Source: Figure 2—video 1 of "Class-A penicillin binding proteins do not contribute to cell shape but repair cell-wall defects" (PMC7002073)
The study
The authors use CRISPR knock-down to tune the levels of two cell-wall-building enzymes, PBP1a and PBP1b, and test what these enzymes do for the shape and the mechanics of the bacterial cell wall.

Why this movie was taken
It shows the assay used to probe cell-wall stiffness. Live E. coli, stuck to poly-L-lysine in a flow tunnel on a slide, are first in high-salt M63 medium; medium with less salt is then flushed in, a 1 osm/L downshock, at 6 s. This raises turgor pressure. The assay strain (AV93) lacks the mechanosensitive channels MscS and MscL, and the tunnel holds a mix of cells with and without PBP1a/PBP1b repression; the movie does not label which cells are which. Single panel, phase contrast, cells dark on grey; no fluorescence is shown. A clock in seconds is printed, from 0 to 19 s in the usable frames. Scale bar 5 µm.

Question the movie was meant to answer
Do the length and width of the cells change when the medium is switched, and if so how, when and by how much?

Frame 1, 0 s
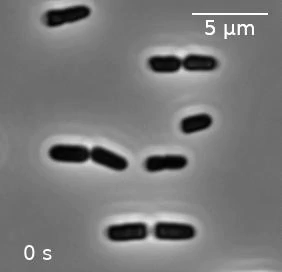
These E. coli are rods whose cytoplasm draws in water by osmosis; when turgor is present it pushes the inner membrane against the peptidoglycan wall, which carries the load together with the outer membrane. The wall's glycan strands run mostly around the circumference and are cross-linked by short peptides. From other work, the Rod complex builds this ordered mesh, while PBP1a and PBP1b also polymerise and cross-link strands; how much they contribute to stiffness is what the assay tests. Dilution at 6 s should drive water inward within a second or so. Without MscS and MscL, cells lose the main valves that would vent solutes and cut the pressure rise short.

Now the cells are at their high-salt baseline, and several are probably plasmolysed, with too little turgor to hold the inner membrane against the wall. The upper-left cell has a blunt, dark protoplast with a pale cap about 0.2–0.4 µm deep beyond one pole, and the right cell of the upper pair has a fainter cap. Withdrawal at the poles is the form known from other work (PMC3325977). The lower sisters end in square faces across a 0.6 µm gap that is greyer than the halo around it, so it may hold their emptied new poles. Their cores, like that of the upper right cell, are pale, as very dense cytoplasm can look in phase. The bent pair is evenly dark with rounded poles, so it looks better filled. One cell has a slight waist, probably early division. Nothing in their appearance identifies which cells are repressed.

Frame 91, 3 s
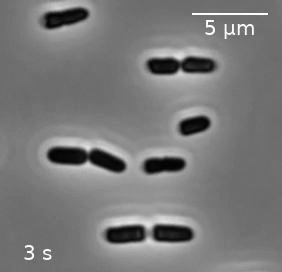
The cells are holding a steady osmotic balance before the shock: water is neither entering nor leaving fast enough to change their volume. In the cells that look plasmolysed this balance is held with little or no turgor, since the pale cap at the pole of the upper-left cell keeps its depth and the cytoplasm does not refill it. Every rod keeps its length and width to within what can be resolved here, and the sister cells keep the same spacing and angle at their poles. The whole group shifts together by a fraction of a cell width, which is movement of the field, so the cells remain anchored to the poly-L-lysine. The paler cores stay in the same few cells, with no swelling, so they are probably a real difference in cytoplasmic density, although focus may add to it.

This flat baseline also separates swelling from growth. Even at a typical doubling time of about an hour, wall synthesis would lengthen a 2–3 µm cell by only a few nanometres in 3 s, far too little to see. A visible size jump within seconds of the switch would therefore come from water entry, by the cytoplasm refilling the wall, by existing wall stretching, or both, not from new wall being inserted.

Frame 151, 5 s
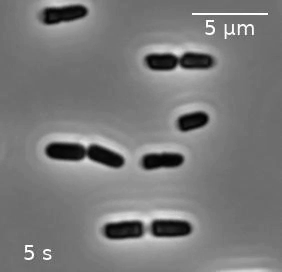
The cells are still in osmotic balance one second before the switch, with no sign that dilute medium has reached them early. Each rod keeps its length and width to within what can be resolved, and the gaps and angles between sisters are essentially unchanged. The polar cap of the upper-left cell and the gap between the lower sisters remain open, so their cytoplasm has not begun to refill. The whole group moves together by about 0.3 µm, again drift of the field rather than cells sliding on the poly-L-lysine.

What is poised to act is the solute held inside. From other work, E. coli in high salt accumulates potassium glutamate and compatible solutes such as trehalose, or betaine and proline if available, which win back water against the salty medium; cells that still look plasmolysed have probably not completed that recovery. These solutes cannot be removed instantly. A 1 osm/L drop corresponds to an ideal pressure difference of roughly 2.5 MPa, well above usual turgor estimates, but part of it will be spent refilling the shrunken cytoplasm, and incoming water will dilute the contents and lower the pressure the wall finally bears.

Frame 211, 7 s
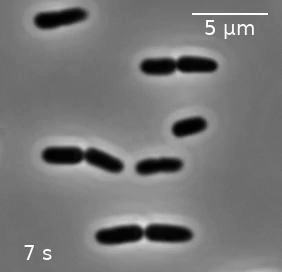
The dilute medium has reached the cells, and water rushing in along the osmotic gradient has both refilled their shrunken cytoplasm and lengthened their envelopes. Most of the change is already present at clock 6 s, and little follows by 7 s, far too fast for growth. The pale cap of the upper-left cell has vanished, square pole faces have become rounded, and pale cores are now evenly dark, as expected when a plasmolysed protoplast swells back against its wall. The darkening probably also includes a lower-index medium and some focus change.

The dark body therefore grows more than the envelope. Each lower sister goes from about 2.6 to 3.1–3.2 µm, over 20%, yet the pair lengthens end to end by only about 10% because much of the growth fills the gap between them. In the upper-left cell the dark body gains about 17%, but the outer outline including the cap about 12%. The short and waisted cells gain roughly 11–12%, and the bent pair, which looked best filled, only about 4%. That spread may reflect how far each cell had plasmolysed, starting turgor or PBP levels.

Width changes by no more than a few percent, although hoop stress in a pressurised cylinder is twice axial stress. The wall probably yields more along its axis: other work finds peptidoglycan stiffer around the circumference than lengthwise (PMC3930494). All cells remain intact.

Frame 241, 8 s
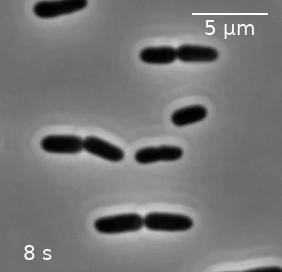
The cells have settled into a new mechanical balance: the stretched wall and outer membrane now resist the raised turgor strongly enough to stop net water entry. The lower sister pair still spans about 6.5 µm, or 3.2 µm per cell, and the other rods hold their 7 s lengths to within about 1–2%. Widths are also unchanged within the blur of the cell edges. The whole group drifts by about 0.75 µm without changing its spacing, so the cells stay anchored.

Rapid stretch followed by a hold fits a mainly elastic wall, with no visible creep, although only a return to high salt could show whether the stretch is reversible. The cells neither shrink nor lyse. In wild-type E. coli, MscS and MscL vent solutes after such shocks and volume can fall back; without them, solutes are probably retained and turgor stays high, though two seconds is too short to exclude slower leakage.

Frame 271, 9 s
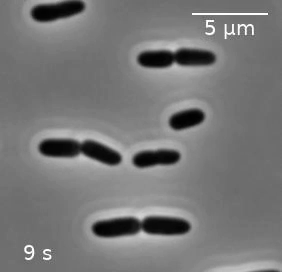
The cells remain in the new mechanical balance, with no measurable swelling, creep or shrinkage between 8 and 9 s. The lower sister pair still spans about 6.4–6.5 µm, and the upper pair, the bent pair, the single short rod and the waisted cell each keep their length to within about 1%, with no resolvable change in width. Contacts and angles between sisters also hold while the whole field drifts by about 0.3 µm.

About three seconds after the switch, the stretched envelope is therefore still carrying the raised turgor without visible yielding, and none of these cells has lysed. The hold alone cannot show that solutes are fully trapped. AV93 may keep minor mechanosensitive channels, and from other work volume recovery after a downshock can take tens of seconds to minutes, so slow leakage would be hidden here.

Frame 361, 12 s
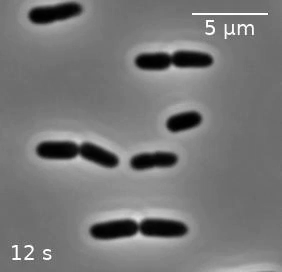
The cells stay in the swollen state about six seconds after the switch, so the wall and outer membrane are still balancing the raised turgor. The lower sisters still span about 6.5 µm, the other rods keep their lengths to within about 1%, and widths do not change resolvably. Any creep or net solute loss is therefore too slow to see over these three seconds. No cell bulges, bends further or lyses.

This stable hold also raises the question of where the extra membrane area came from. In other work, lipid bilayers rupture when their area is stretched by only a few percent, yet several protoplasts lengthened by 10–20% with no matching narrowing. Because some of these cells had withdrawn from their poles in high salt, their inner membrane probably held folds or other slack that opened out as the cytoplasm refilled the wall. The outer membrane had to follow only the smaller extension of the envelope, about 10% or less in the pairs. Phase contrast cannot resolve membrane folds, so this remains an inference.

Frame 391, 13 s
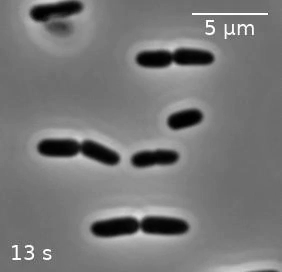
A diffuse body has appeared against the flank of the upper-left cell about seven seconds after the downshock. It was absent at 12 s, is blurred and paler than the attached cells, and sits inside its own broad halo, as a loose bacterium or fragment above the focal plane would. The neighbouring cell keeps its dark contents and stays within about 3% of its length, and its flank looks notched only where the body and its halo overlap it. A bleb pushed out through a wall defect could look similar, so this frame alone does not settle it. Lysis is a fair possibility to consider: in other work, channel-less E. coli often burst after a downshock, and some leak protein yet stay phase dark (PMC3869158).

The other cells keep their lengths and widths, so for them pressure and envelope tension remain balanced, with no visible creep or volume loss.

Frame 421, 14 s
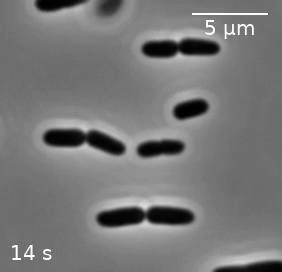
The attached cells still hold their swollen state eight seconds after the downshock. The lower sisters span about 6.4 µm, the upper pair about 5.2 µm, and no rod changes length or width resolvably while the whole field drifts by about 0.75 µm. Turgor and envelope tension therefore remain balanced, without visible creep or net volume loss.

The diffuse body has left the flank of the upper-left cell and lies beyond its end, about 3 µm farther along relative to that cell, and looks darker and more compact. An object moving this fast is probably a loose bacterium or fragment above the focal plane, carried by the flow. The visible part of its former neighbour is as dark as before and smooth-edged, with no notch, although the frame cuts off its upper side. An expelled bleb swept away by the flow is not excluded, but nothing shows that the wall failed.

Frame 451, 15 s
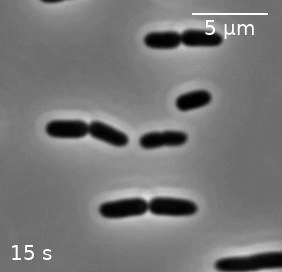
The attached cells remain in force balance about nine seconds after the downshock, with the stretched envelope still bearing the raised turgor. The lower sisters span 6.5 µm, the upper pair 5.2 µm and the waisted cell 3.1 µm, all unchanged since 14 s. Widths, contacts and angles also hold while the field drifts by about 0.6 µm.

The waisted cell is informative because its notch persists without opening or bulging. Its shape is probably built into the peptidoglycan at the division site, where other work places FtsW and PBP3 with PBP1b, so higher pressure stretches the wall without erasing the constriction. This site is therefore not an obvious weak point here.

The pale object beyond the upper-left cell is gone, although drift alone should have left its lower edge in view. This strengthens the reading of something loose carried by the flow, though its origin remains unknown; no lysis is visible.

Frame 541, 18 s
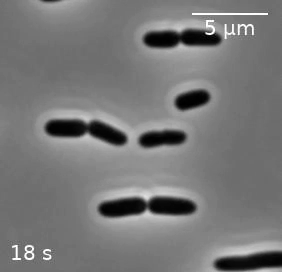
The attached cells are still in the swollen balance about twelve seconds after the downshock, with no resolvable swelling, creep or shrinkage since 15 s. The lower sisters span about 6.5 µm, the upper pair 5.2 µm and the waisted cell about 3.2 µm, each within 1% of its earlier length. Widths, notch, pole contacts and angles also hold, and the field drifts by only about 0.1 µm.

This puts a limit on slow processes. The dark bodies gained roughly 4–25% in length within a second or so, so any later net change below 1% is a small fraction of that gain in the more responsive cells. Length before and after the switch is therefore insensitive to exactly when the plateau is read. It measures stiffness cleanly only if cells began under turgor and the wall itself is measured. Where the cytoplasm began withdrawn from the poles, its dark outline also reports refilling, which would make the wall seem softer than it is. Growth should add under 10 nm per cell by now, still invisible.

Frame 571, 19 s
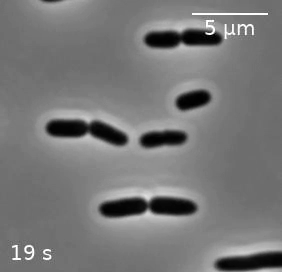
The attached cells end the movie in the same swollen balance, about 13 s after the downshock. The lower sisters span about 6.5 µm, the upper pair 5.2 µm and the waisted cell 3.1–3.2 µm. None changes in length, width or notch beyond measurement scatter while the field drifts by under 0.1 µm.

The movie therefore shows one fast response, mostly done within a second, then a plateau without visible creep, recovery or lysis. Cytoplasm that had withdrawn from the poles refilled the wall, and the envelopes lengthened by roughly 10% in the straight pairs and about 4% in the bent pair. Width gain is at most a few percent, which could still add some volume.

Such modest swelling should dilute the cytoplasm only partly, probably leaving a good part of the 1 osm/L step as extra turgor unless solutes escaped quickly by other routes. Stiffness thus cannot be read from the dark outline alone: starting plasmolysis and final pressure matter too. Without repression labels, the spread between cells cannot be assigned to PBP1a or PBP1b.

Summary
These *E. coli* are rods whose peptidoglycan wall and outer membrane enclose cytoplasm that draws in water by osmosis. From 0 to 5 s in high salt, the cells keep constant length, width and arrangement. Several are probably plasmolysed: a pale cap lies beyond the dark protoplast of the upper-left cell, a fainter one beyond the right cell of the upper pair, and the lower sisters end in square faces across a grey gap. After the 6 s downshock, water refills the cytoplasm and lengthens the envelope, mostly by 6 s and nearly completely by 7 s, far too fast for growth. The cap disappears, poles round up and pale cores darken.

From 7 to 19 s, the cells hold their new lengths without visible creep, recovery or lysis, so pressure and envelope tension have balanced again. Lacking MscS and MscL, they probably retain most solutes, although slow leakage would be missed. The wall probably yields along its axis because peptide cross-links stretch more easily than circumferential glycans (PMC3930494). The diffuse body beside the upper-left cell at 13 s was probably a loose cell or fragment carried by the flow.

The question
Yes for length: every cell that stays fully in view elongates at the switch. The dark bodies gain roughly 4% (bent pair), 11–12% (short and waisted cells) and over 20% (each lower sister). End to end, however, the lower and upper pairs gain only about 10–13%, depending on where the edge is placed, because part of the dark-body gain is cytoplasm refilling emptied poles. The 5 to 7 s frames place the change within about a second, and the 7 to 19 s frames show the plateau. Width rises by no more than about 0–5%, within the uncertainty of the cell edge. Blur cannot explain the lengthening, because it would widen cells too.

The movie therefore answers clearly for length and timing, but only partly for width. It does not show whether PBP1a or PBP1b changes stiffness, because repression is unlabelled, starting plasmolysis and final turgor vary or are unknown, and high salt is not restored.

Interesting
1. Cells that look most plasmolysed at 0 s (lower pair, right cell of the upper pair, upper-left cell) lengthen most, about 16–25% by their dark bodies, while the well-filled bent pair lengthens least. At the outer edge the spread shrinks, to about 10–12% apart from the bent pair. Starting water loss may therefore mimic a softer wall. Confidence is moderate. A wall or outer-membrane label, with a cytoplasmic marker and graded shocks, would test it.

2. Sisters stretch by similar amounts in the lower pair, less so in the bent pair (about 2% and 6%, near the measurement limit) and not in the upper pair (about 8–11% and 17%). Solute content, wall properties or the extent of plasmolysis may be shared at birth. Confidence is low with three pairs; lineage tracking with a repression marker would test it.

3. The lower sisters extend into their gap with centres nearly fixed, whereas the upper sisters' centres move apart by about 0.3 µm. Which poles had emptied may explain part of this: the lower protoplasts had probably withdrawn from the new poles they share, the upper right one from its outer pole. Touching cells pushing each other could add to it. The movement is clear, the cause a guess; labelling the wall would show whether the gap was already spanned by it.

